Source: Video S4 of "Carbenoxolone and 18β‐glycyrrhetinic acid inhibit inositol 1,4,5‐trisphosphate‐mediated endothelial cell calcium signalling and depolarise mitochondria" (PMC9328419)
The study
The authors image calcium in the endothelium of opened, pinned-out mesenteric arteries from male Sprague-Dawley rats, and test two drugs widely used as gap junction blockers, carbenoxolone and 18βGA.

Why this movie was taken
It compares one preparation without and with 18βGA. Cells are loaded with the calcium dye Cal-520 (grey, 5 µM) and caged IP3 (5 µM). After a 30 s baseline, a flash of about 1 ms releases IP3 in a spot about 70 µm across (yellow circle, according to the caption), bypassing plasma membrane receptors. Calcium activity is overlaid in green. Upper panel: control. Lower panel (labelled 18b GA): second recording, after 15 min rest and 45 min in 40 µM 18βGA. Widefield imaging, recorded at 10 Hz; the printed clock runs from 0.0 to 99.8 s. Scale bar 50 µm.

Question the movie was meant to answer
How does endothelial calcium, inside and outside the photolysis spot, respond to local IP3 release in each of the two conditions?

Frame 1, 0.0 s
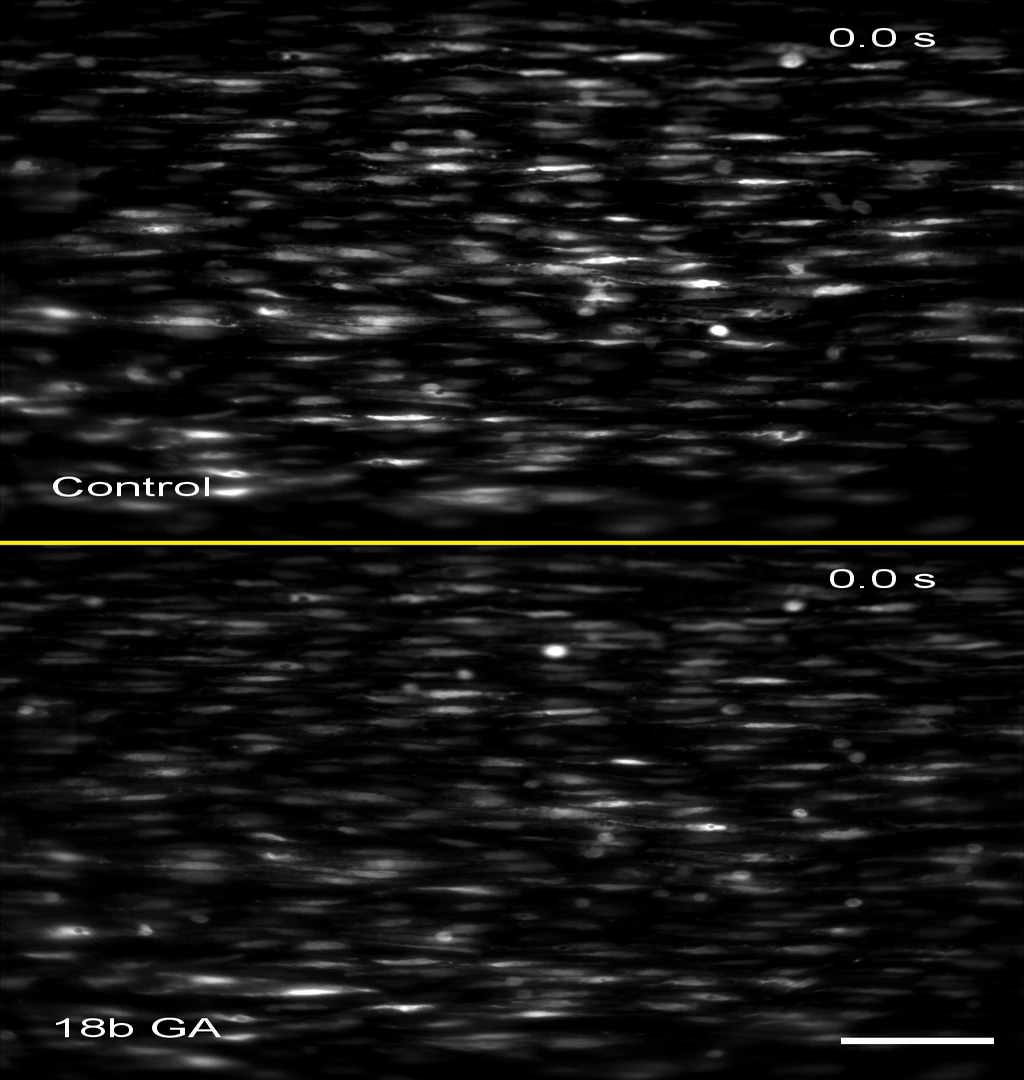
The endothelium lies exposed as a single sheet of living cells, elongated along the vessel's long axis, as arterial endothelium normally aligns with blood flow; the movie is stretched nearly twofold along that axis, so the cells are stouter than they look. Cal-520 reports cytosolic calcium, though differences in dye loading and focus mean that a brighter cell does not necessarily have higher calcium. In other work on endothelium, IP3 opens IP3 receptors on the endoplasmic reticulum; the released calcium recruits more receptors, and pumps then clear it. The rise drives nitric oxide production and hyperpolarisation, which relax the underlying muscle. Connexin gap junctions could pass IP3, calcium or current to neighbours, but later work in rat mesenteric endothelium found that they contribute little to the calcium wave and that each recruited cell makes its own IP3 (PMC12243451). Uncaging IP3 in a small patch will therefore test two steps: store release within the patch and spread to cells beyond it.

Both recordings are shown before the flash, with no calcium activity overlaid in either. Many of the same cells can be recognised in the two panels, so the sheet has largely survived the first run and the drug incubation. The 18βGA cells are dimmer overall, probably from dye loss or bleaching, although lower resting calcium is possible. A few rounded, bright bodies are probably damaged endothelial cells or adherent blood cells.

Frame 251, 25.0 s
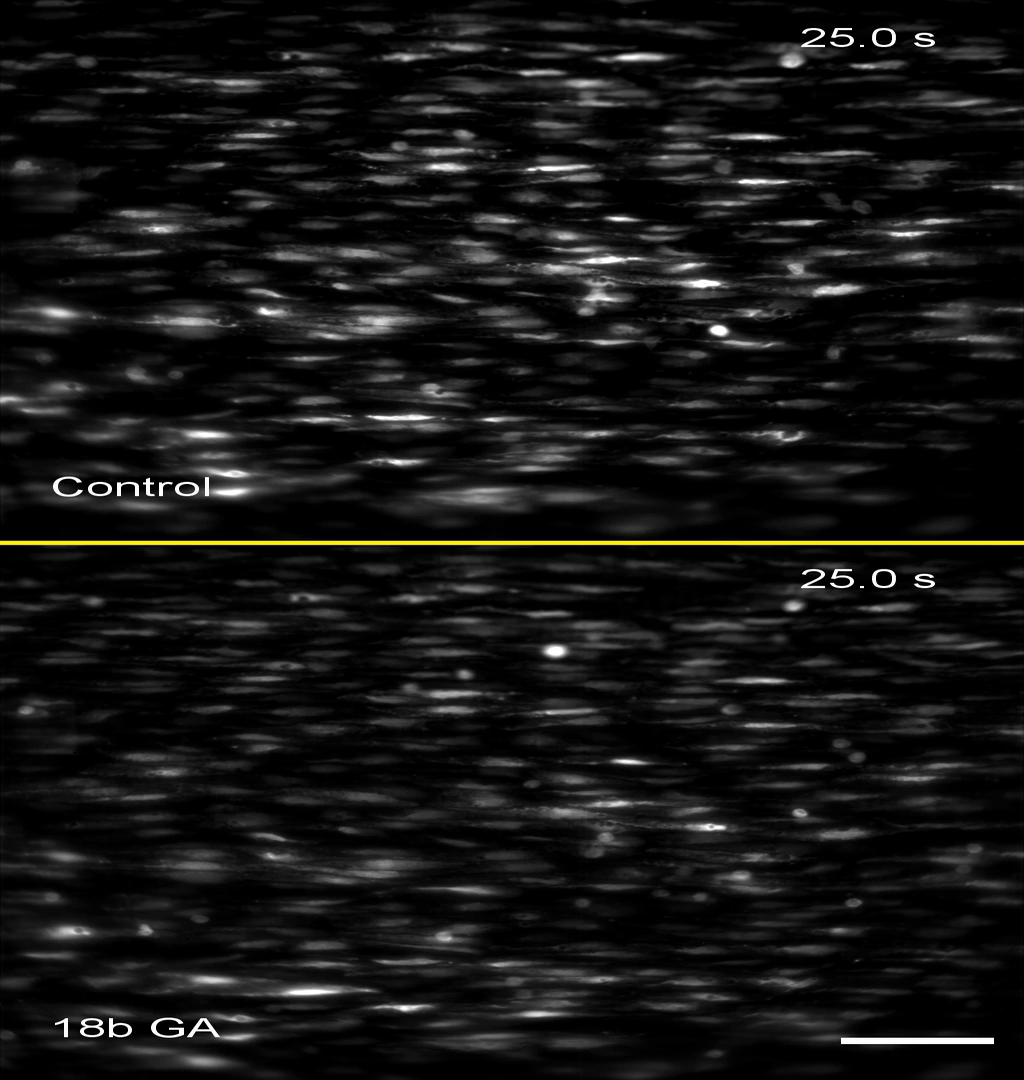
Neither sheet shows calcium activity in these 25 s: the overlay is empty with and without 18βGA, so there is no sign that the caged IP3 engages its receptors before the flash. This tells us less about rest than it seems to. The grey cells are a single still image carried through the baseline, so they cannot show a slow calcium rise, dye leak or change of cell shape; only the overlay reports calcium over time.

A completely silent sheet would also be unusual. Unstimulated rat mesenteric endothelium has been reported to produce about 86 IP3-dependent calcium events per minute per mm² (PMC6341391), so a field of this size should give about four in 25 s. Such small events probably fall below the overlay's threshold, or the overlay is not drawn before the stimulus.

The 18βGA cells are dimmer throughout, but nothing here shows whether their stores are as full, or their IP3 receptors as responsive, as in control. Only the flash, still to come, can test that.

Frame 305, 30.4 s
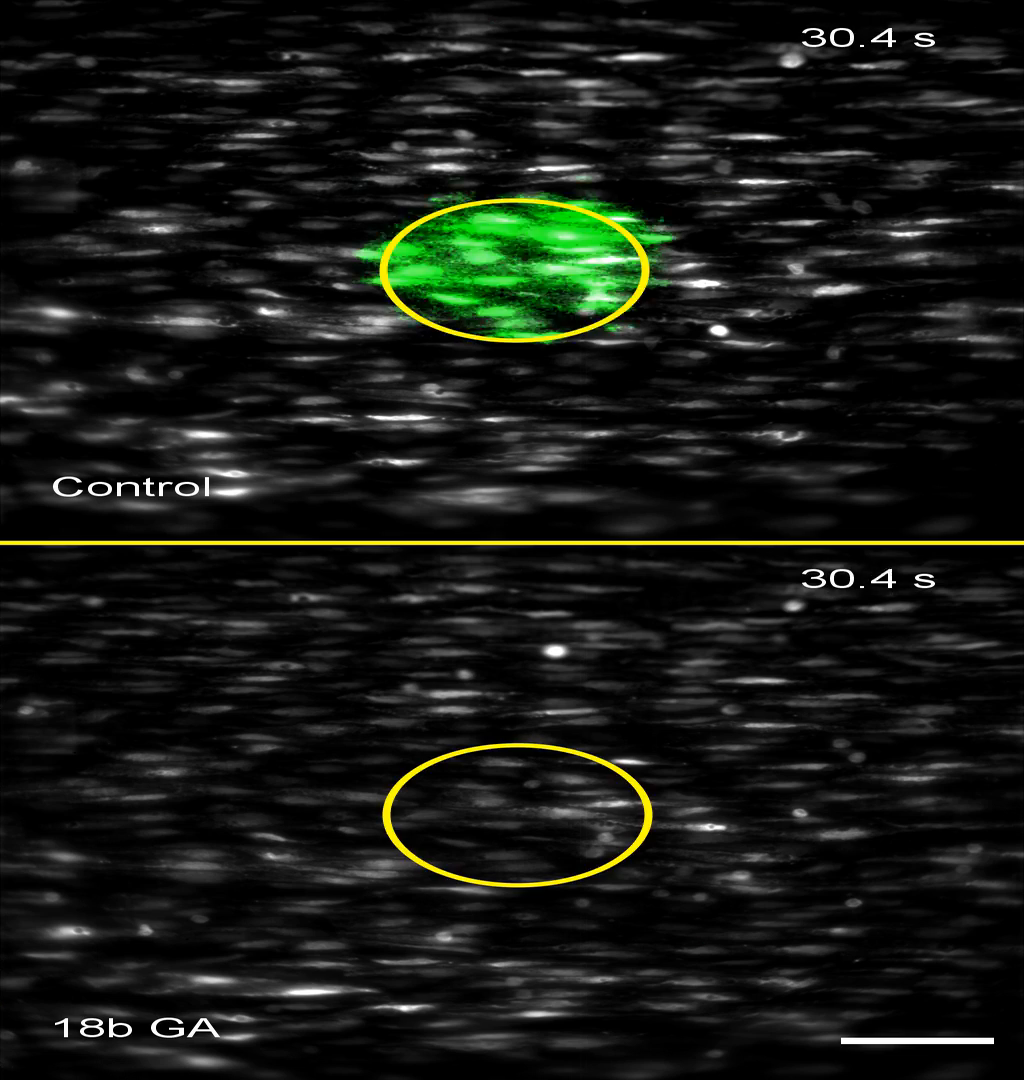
Uncaged IP3 has opened the stores of the control cells: calcium activity covers nearly the whole photolysis patch at 30.4 s, within about 0.4 s of the flash scheduled for 30 s, where none was overlaid at 30.2 s. Because cells across the patch are already active together, each is probably releasing its own stored calcium through IP3 receptors rather than waiting for a wave. The response reaches only slightly past the spot's edge, by up to about 9 µm along the cells' long axis and less across it. IP3 and calcium diffusing within cells that straddle the edge could explain this, as could scattered light; it does not yet show transfer to neighbours.

In 18βGA, cells show no overlaid calcium activity so far, even inside the spot. The deficit therefore lies before any spread between cells, and blocked gap junctions alone would not readily explain it. Depleted stores or inhibited IP3 receptors are possible, but so are lost caged IP3, weaker dye signal or a delayed response.

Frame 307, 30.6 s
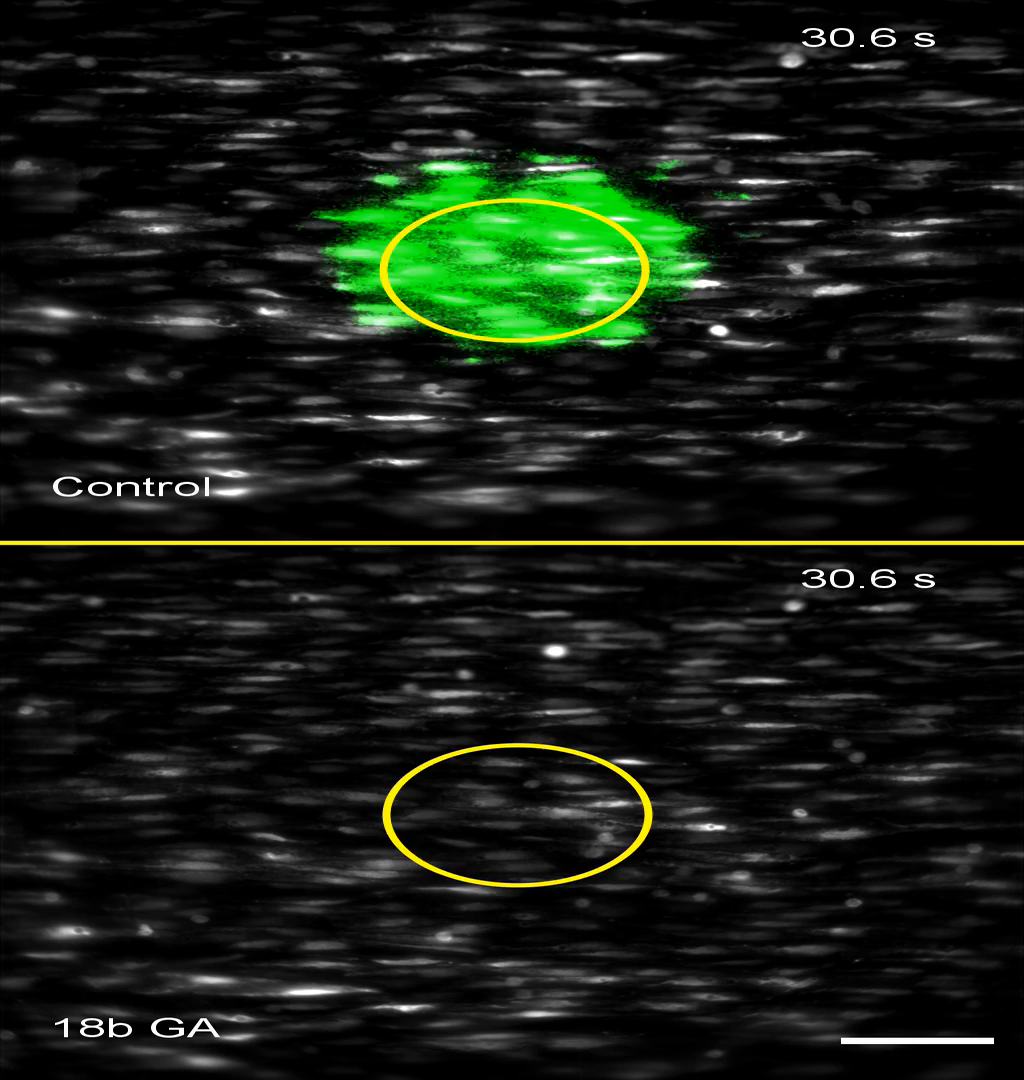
Calcium activity in the control sheet now involves cells clearly outside the photolysis spot. In 0.2 s the active area's mean radius has grown by about 17 µm, with about 20 µm gained at both ends and on one flank but only about 8 µm on the other, while activity within the spot has filled in. Straddling cells alone no longer explain the reach. The pace, near 85 µm/s, resembles the roughly 70 µm/s reported for IP3-evoked waves in this endothelium, where each recruited cell makes fresh IP3 through a Gq-coupled receptor and phospholipase C, with little contribution from gap junctions (PMC12243451). IP3 diffusing at about 100 µm²/s (PMC9941478) would spread only about 9 µm in 0.2 s, so simple diffusion fits less well. A weaker IP3 dose from scattered light could still make outlying cells respond later. The ragged front suggests that cells differ in sensitivity or dose.

The 18βGA cells still show no overlaid activity, inside or outside the spot. A delay of a few tenths of a second is now less likely, but the other explanations remain, and with no source response this panel cannot test spread.

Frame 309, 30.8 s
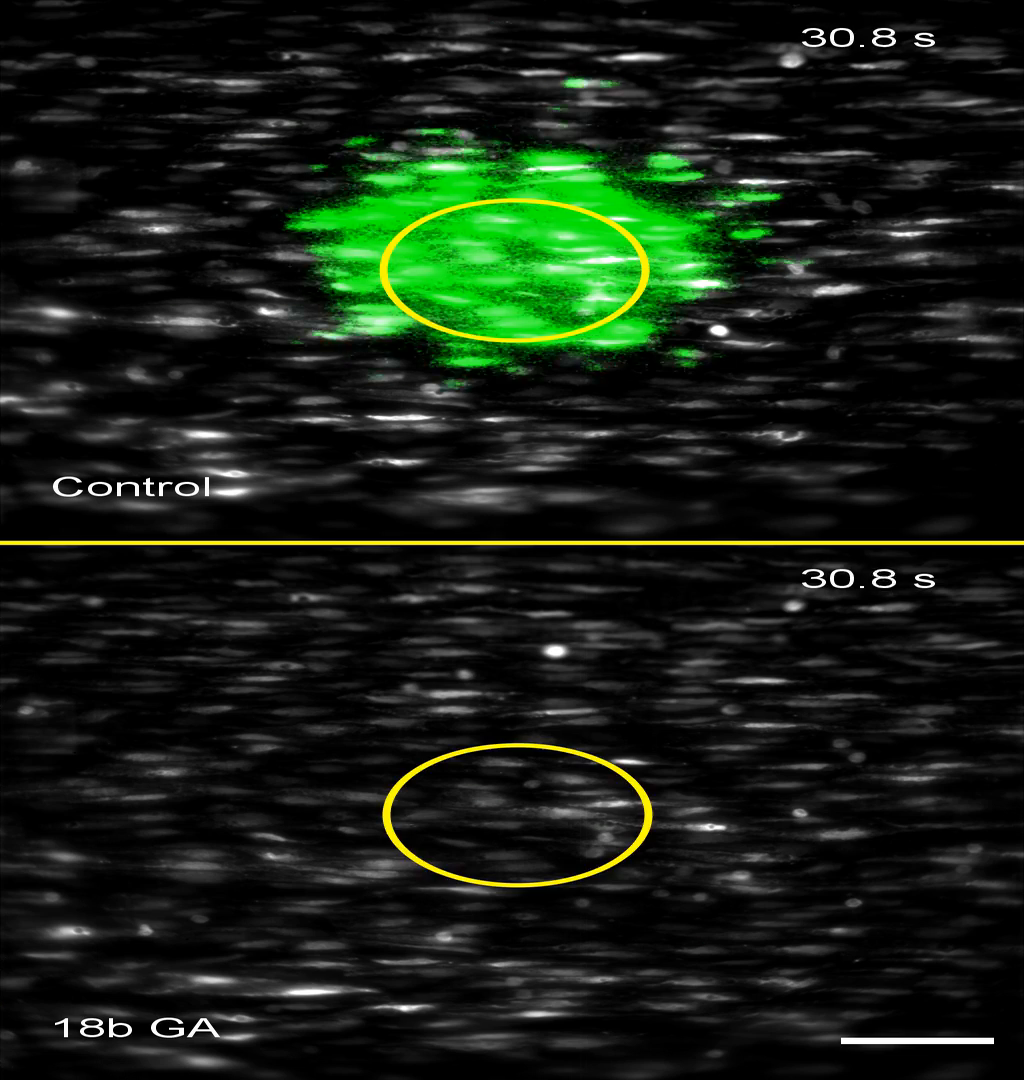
Calcium release keeps recruiting control cells beyond the photolysis spot. In 0.2 s the active area's mean radius has grown by another 11 µm or so, to about 72 µm, the flank that lagged has its first clearly active cells, and the patch shows no sign of recovering. Some cells ahead of the front showed only a fleck of activity at 30.6 s and are now active along much of their length, as expected if release starts at one site and calcium recruits further IP3 receptors.

One active cell lies several rows out, past cells that remain inactive. That fits a simple neighbour-to-neighbour relay poorly; a more sensitive cell, stray uncaging or a coincidental spontaneous event are possible. Once the movie's stretch along the cells' axis is allowed for, spread has no clear preference for that axis: the front is 66–70 µm from the spot's centre at the ends, 78 µm on one flank and 58 µm on the other. A route confined to end-to-end contacts is therefore unlikely.

The 18βGA cells remain inactive, with no late response at about 0.8 s.

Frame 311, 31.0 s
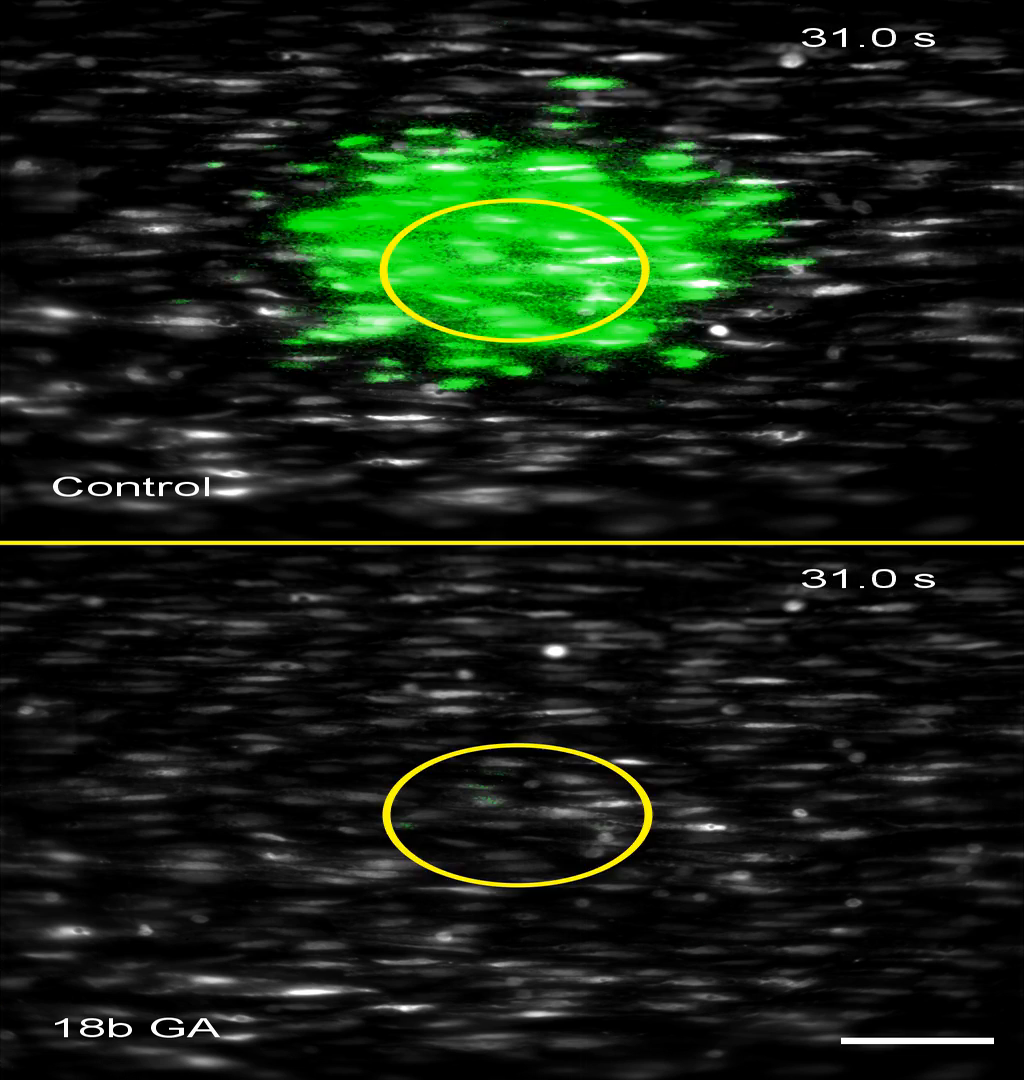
Control recruitment is now proceeding cell by cell. The active area's mean radius has grown by about 9 µm, to 81 µm, while separate cells around its edge turn on or fill along their length, consistent with each cell regenerating release from its own stores once its threshold is crossed. A falling IP3 level away from the patch would explain the patchy edge, whether that IP3 is remade from cell to cell or came from stray light. The outlying cell is now active along its length, and cells between it and the front are only now filling in. It therefore led them, which again argues against a strict relay.

In 18βGA, a few faint flecks of activity appear in cells inside the spot and none outside. They are near the detection limit, but their confinement to the spot suggests a weak, late response. If they persist, some IP3 is being released and some stores remain usable, with release greatly reduced or slowed. Too little source activity exists to judge spread.

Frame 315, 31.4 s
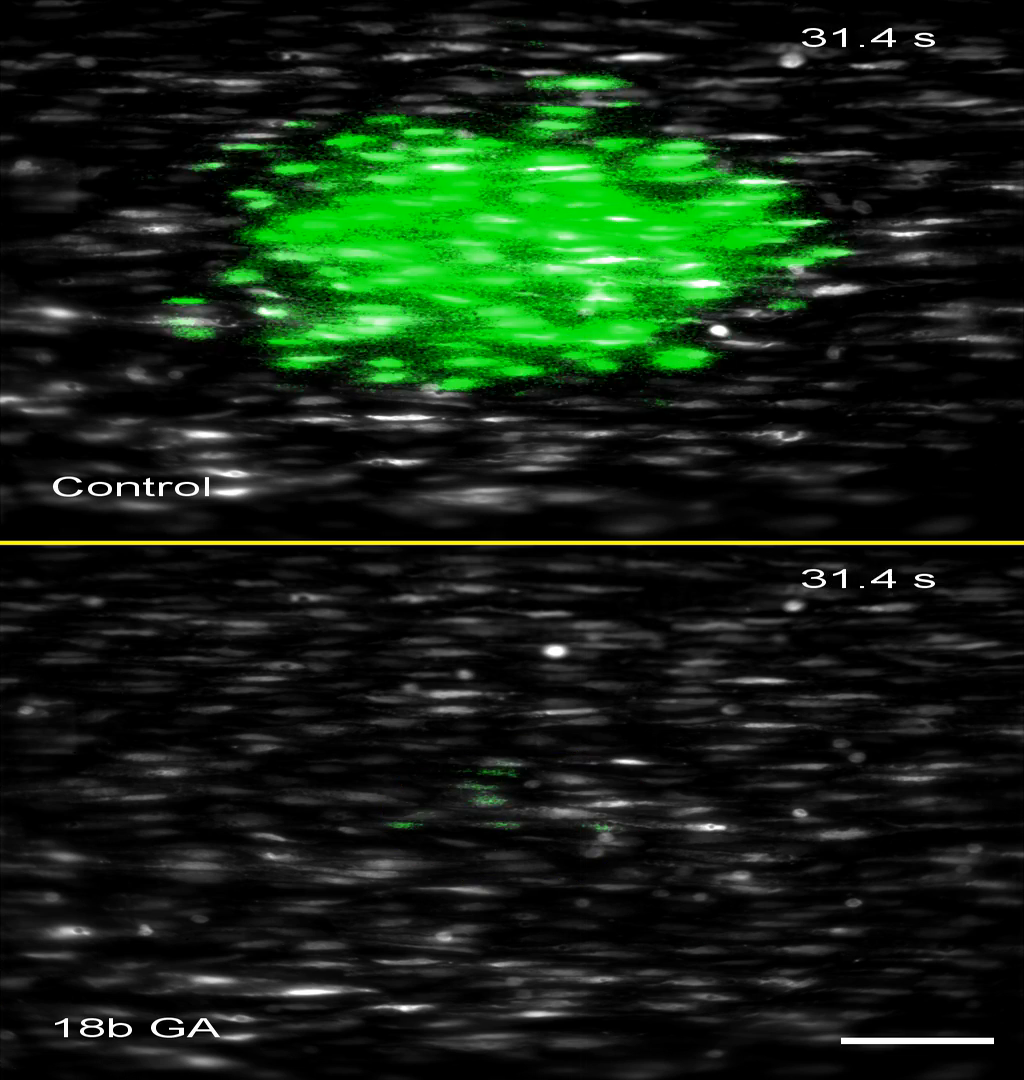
Calcium recruitment in the control sheet is slowing overall but still moves along the cells' axis. Over 0.4 s both ends of the active area advance about 20 µm and one flank about 12 µm, while the flank that lagged gains only about 4 µm although its cells fill in. The mean radius gained 7 µm in the first 0.2 s but 4 µm in the second. This suggests that cells at the edge sit close to their release threshold, as expected if the IP3 reaching them or made in them falls with distance. A separate pair well beyond one end, one of them only a fleck at 31.0 s, is now clearly active, so recruitment still skips less responsive cells. The photolysed cells remain at their peak, with no sign yet of calcium clearance.

In 18βGA, the faint flecks persist in the same cells and a few others join, about six in all, every one within the photolysis area. Some IP3-evoked release therefore probably survives, but weak and late. No spread is visible, yet so feeble a source cannot reveal whether cells can still pass the signal on.

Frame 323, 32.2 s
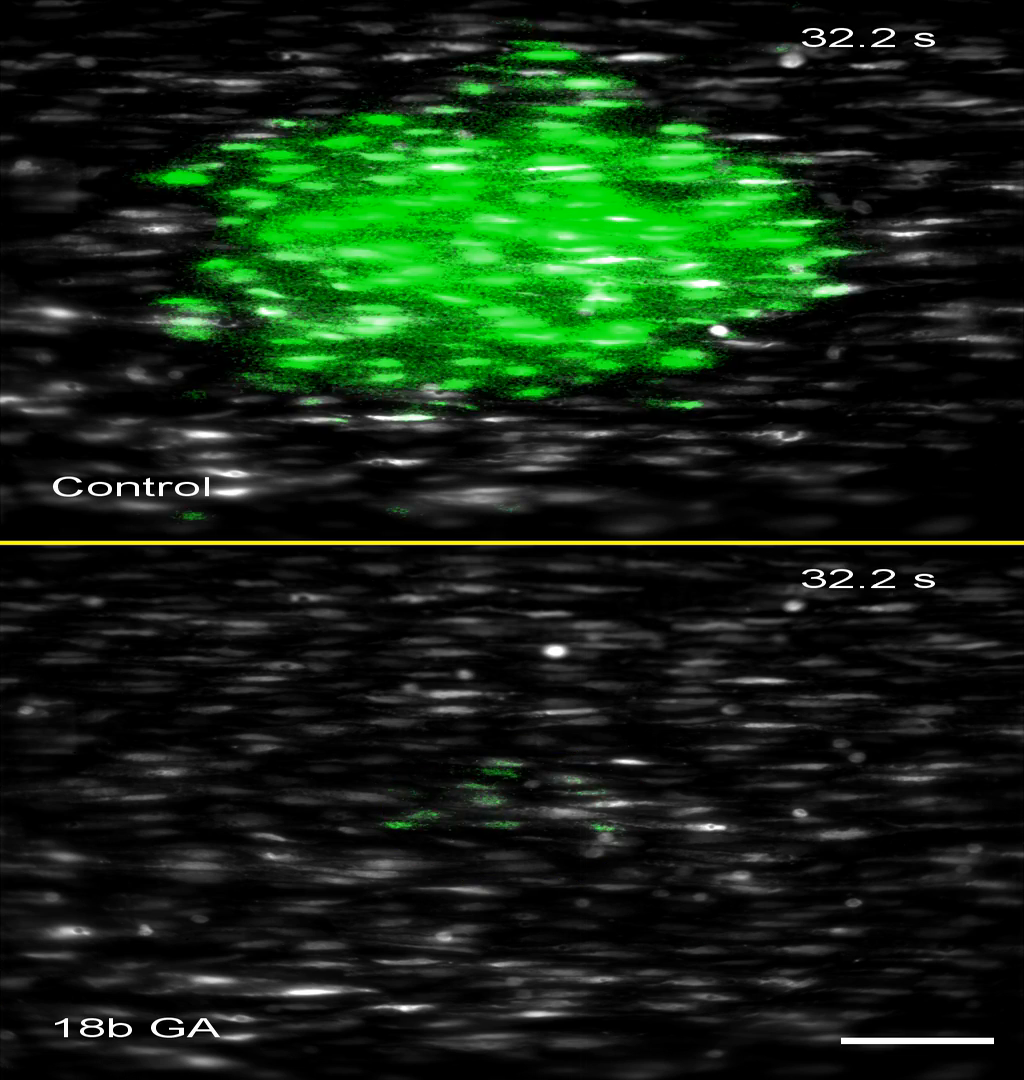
Calcium recruitment in the control sheet continues but has slowed: over 0.8 s the mean radius of the active area grows about 11 µm, to 103 µm, half the rate of the previous 0.4 s, as single cells join at the ends and along both flanks. That fits IP3 close to threshold at the edge, leaving the more sensitive cells to fire late. Three cells many rows beyond one flank also begin to show faint activity, the first near 31.6 s, with quiet cells in between. A continuous relay is unlikely to have reached them; spontaneous release seems more likely, although a delayed response to trace IP3 from stray light is possible.

Inside the active area, the overlay begins to thin between the brightest cells, and in the spot it has fallen a few per cent from its peak at about 31.4 s, perhaps the first sign that pumps are outpacing release. Most cells remain active.

In 18βGA, the weak response builds slowly: the earlier cells persist and a few more join, all within or at the edge of the spot. This strengthens the case for real but strongly reduced release, still without visible spread.

